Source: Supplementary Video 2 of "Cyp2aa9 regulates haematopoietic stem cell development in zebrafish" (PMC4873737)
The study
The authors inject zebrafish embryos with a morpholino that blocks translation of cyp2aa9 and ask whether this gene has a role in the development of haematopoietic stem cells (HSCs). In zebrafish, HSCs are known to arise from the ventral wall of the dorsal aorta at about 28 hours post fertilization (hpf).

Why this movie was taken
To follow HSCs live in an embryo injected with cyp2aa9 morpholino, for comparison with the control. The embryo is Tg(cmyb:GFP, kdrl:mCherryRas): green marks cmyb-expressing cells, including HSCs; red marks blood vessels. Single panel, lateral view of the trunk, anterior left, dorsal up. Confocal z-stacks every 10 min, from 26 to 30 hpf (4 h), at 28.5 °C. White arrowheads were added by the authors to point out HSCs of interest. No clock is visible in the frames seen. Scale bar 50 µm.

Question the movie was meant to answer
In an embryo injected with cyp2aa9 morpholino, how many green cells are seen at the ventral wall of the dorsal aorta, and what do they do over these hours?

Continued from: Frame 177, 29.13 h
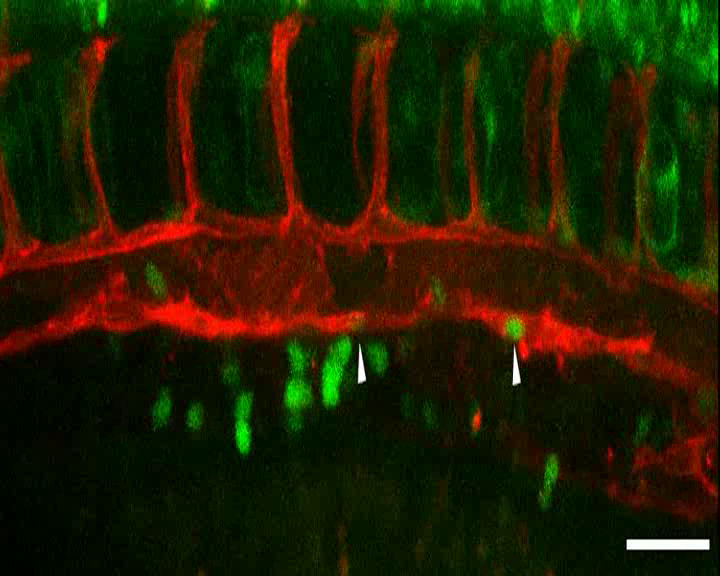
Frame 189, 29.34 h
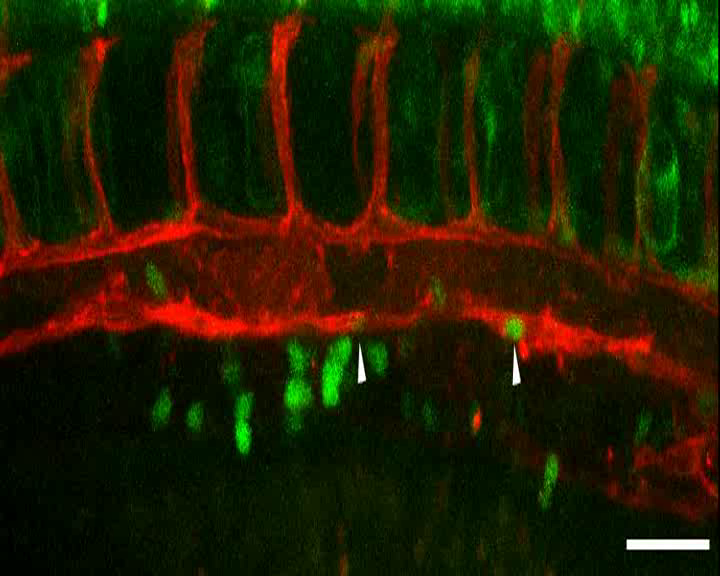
The aortic floor still holds both marked candidates, and nothing advances. The tailward cell stays round and GFP-positive within the kdrl-labelled wall, the mCherry-positive knob still on its tailward side, so the possible preparation for exit noted at 29.13 h has gone no further. The middle candidate remains a weak patch where GFP overlaps mCherry in the floor, as expected of a haemogenic endothelial cell with little cmyb expression, and the lost headward candidate does not return.

The GFP cells inside the aorta and those beneath it also keep exactly the same places and shapes. Free blood cells should have moved, so this is most likely one stack shown repeatedly, even though the estimated interval slightly exceeds 10 min. The stillness is therefore not evidence that the luminal cells have attached or that the candidates are blocked. The count stays at two in the wall, with no confirmed exit.

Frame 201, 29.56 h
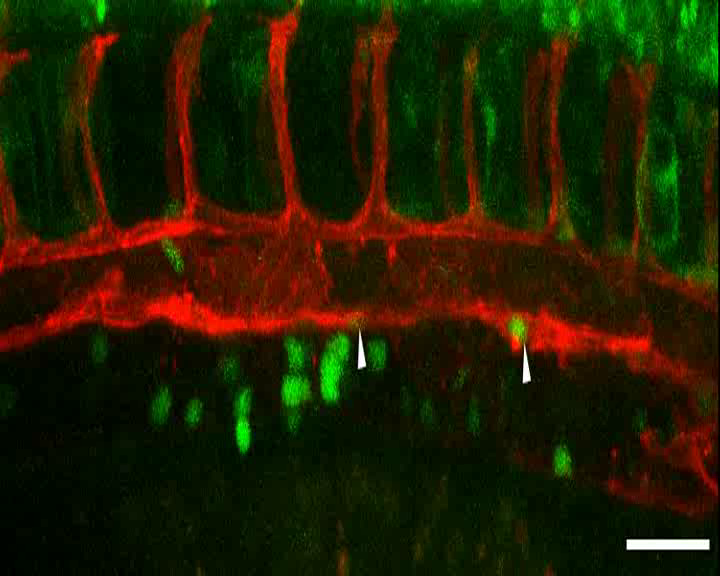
The tailward candidate stays in the aortic floor and does not leave. It sits about 2 µm deeper within the wall and its GFP patch has become more oval, but kdrl-labelled material again lies beneath it. The less covered underside I read at 29.13 h as possible preparation for exit was therefore not sustained; the wall around the cell is probably still remodelling. The middle candidate remains barely GFP-positive, so at about 29.5 h two candidates are in the wall and no exit is confirmed.

The floor's luminal projection has flattened and the GFP cell beside it is gone. Another luminal GFP cell now lies nearer the roof, either moved or replaced, as expected of blood cells. Below the aorta, the mCherry that coincided with a faint GFP cell has vanished while the GFP remains, which supports chance overlap over a new HSC. The deep tailward GFP cell has shortened and shifted, so its stretched shape was temporary. A faint GFP cell shows below the floor at the head end, with no precursor seen in the wall.

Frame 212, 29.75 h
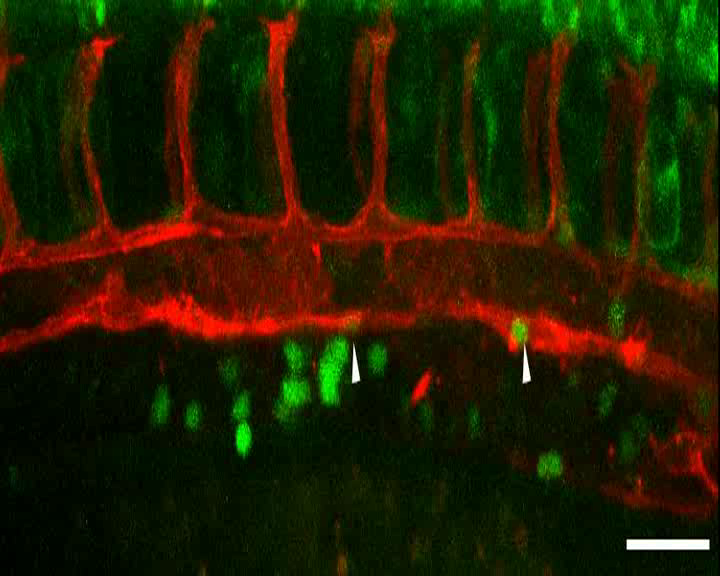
Near the end of the recording, the aortic floor still retains both marked candidates and releases neither. The tailward cell looks slightly rounder, but kdrl-labelled material still lies beneath it. The middle candidate shifts a few micrometres headward yet remains barely GFP-positive within the wall, so there is no sign of strongly rising cmyb expression. The count stays at two, with no confirmed exit. That would fit stalled or slow emergence, but this embryo alone cannot attribute it to cyp2aa9 loss.

The surrounding cells turn over in one step between stacks. The luminal GFP cell near the roof and the faint cell below the floor at the head end are gone, and another GFP cell appears inside the aorta toward the tail, probably a blood cell. A slender mCherry-positive, GFP-negative body appears about 40 µm below the floor, between the candidates; it resembles the earlier drifting ones and is not an HSC by these markers. The deep tailward GFP cell rounds up and moves several micrometres headward, so it is mobile or loosely held, while the central cluster stays largely in place.

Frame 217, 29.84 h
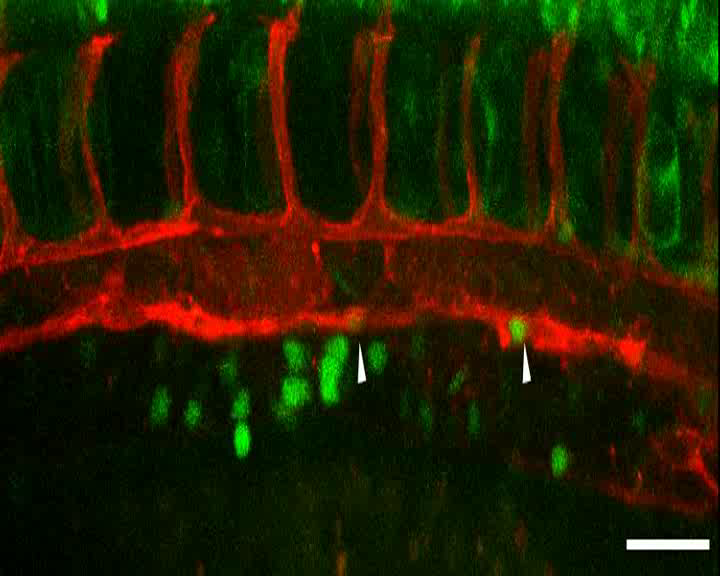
The aortic floor ends the recording much as before: both remaining candidates stay in the wall and no cell exits. The tailward cell is still compact, rounded and GFP-positive. The kdrl-labelled wall now flanks it on both sides with a small gap below, so its underside again looks less covered. A similar opening at 29.13 h closed again, so this more likely reflects continuing wall remodelling than the start of release. The middle candidate keeps its weak GFP within the mCherry-positive floor, without a convincing rise in cmyb expression.

The mobile cells turn over once more. The slender mCherry-positive body, the luminal GFP cell toward the tail and faint cells below it are gone, while a few faint GFP cells appear below the floor. The deep tailward cell elongates and shifts about 5 µm back toward the tail, so its earlier headward move was not sustained migration.

Over nearly 4 h, one of three candidates bent out of the wall and was then lost, and two stayed. The control embryo carries 17 marked cells at this age against two here, so the shortage lies mainly in how few cells begin, at least in this pair of embryos.

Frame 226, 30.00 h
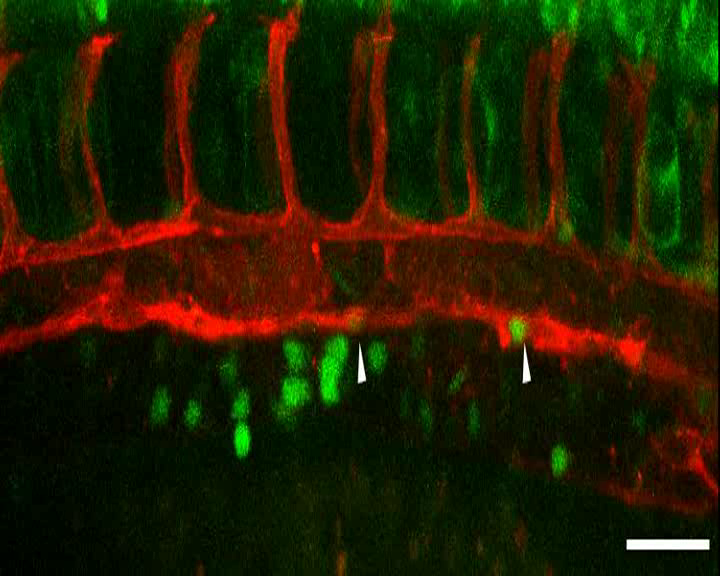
The aortic floor shows no further change: the tailward candidate stays rounded and GFP-positive between flanking stretches of kdrl-labelled wall, and the middle one keeps its weak GFP within the floor. Even the faint, normally mobile GFP cells below the aorta match exactly, so this is almost certainly the last stack repeated. It tells us nothing new about whether the candidates are stalled.

The recording therefore ends with two marked cells still in the ventral wall, and a third that sank out of the wall but was lost without a resolved fate. Weak cmyb expression in the middle cell and the tailward cell's failure to separate would fit poor haemogenic progression, in a trunk whose aorta and intersegmental vessels look intact. Emergence has barely begun at this age: other imaging puts peak extrusion at 42.5 to 52 hpf (PMC8085226). These two cells could still leave later, so delay and block remain indistinguishable for them. The scarcity of candidates is the stronger difference from the control, which has 17 marked cells at the same time.

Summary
Haemogenic endothelial cells in the floor of the dorsal aorta switch on cmyb, round up and leave basally as HSCs. The kdrl-labelled aorta and intersegmental vessels stayed intact from 26 to 30 hpf, but few cells entered this programme. At 26.00 h the floor held three marked candidates: two neighbours with faint cmyb:GFP and one brighter, rounded cell toward the tail. The headward faint one sank about 5 to 6 µm, bulging from the wall's underside from 26.9 to 27.35 h, and its wall site was empty by 27.8 h. A GFP-positive body then lay about 10 µm below the floor at 28.03 and 28.24 h and was gone by 28.47 h. The middle candidate stayed faint throughout. The tailward cell slid about 13 µm headward along the wall by 29.13 h, and a space beneath it opened (29.13 h), closed (29.56 h) and reopened (29.84 h), yet it was still there at 30 h. A GFP-positive cluster below the aorta largely kept its place, while other GFP cells, probably blood cells, came and went between stacks.

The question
The authors mark three GFP cells at the ventral wall at first (26.00 h), only one of them clearly bright, and two at the end (30.00 h). One bent out of the wall and was then lost, two stayed, and no lasting new GFP cell appeared in the wall. In the control movie eleven cells are marked at 26 h and seventeen at 30 h. So the morpholino embryo has far fewer candidates from the start and gains none, which fits a need for cyp2aa9 before or early in haemogenic commitment more than a block of exit alone. This compares one embryo with one, using the authors' marks. Peak emergence comes at 42.5 to 52 hpf (PMC8085226), so later recovery remains possible, and the movie cannot show how cyp2aa9 acts.

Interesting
1. The GFP-bright cells below the aorta lack clear mCherry and mostly hold position for 4 h. The control has a similar, equally stationary and unmarked row, so they are probably not emigrated HSCs. They could be pronephric multiciliated cells, since cmyb is listed among genes highly expressed in multiciliated cells (PMC11545745), or primitive blood progenitors. Confidence is moderate for not HSCs, low for which. Staining for pronephric, ciliary and blood markers would decide.

2. The headward candidate left the wall, but the GFP below it vanished between 28.24 and 28.47 h. The mCherry speck there had been present since 26 h, so it is not a remnant. The cell could have disintegrated, as emerging cells do in pten mutants (PMC8049872), or moved out of depth or into the vein. Confidence is moderate for leaving, low for death. The authors' supplement reports no obvious morpholino-induced apoptosis with p53 knockdown as a check. Imaging every minute or two with a death reporter would test this one cell type.

3. The tailward candidate stayed rounded and slid along the floor while the wall beneath it opened and closed. It may start exit but fail to detach, or simply be slow. Confidence is moderate for retention and low for arrest. Imaging to 52 hpf with actin and junction reporters, in mutants and with morpholino-resistant mRNA rescue, would separate these.

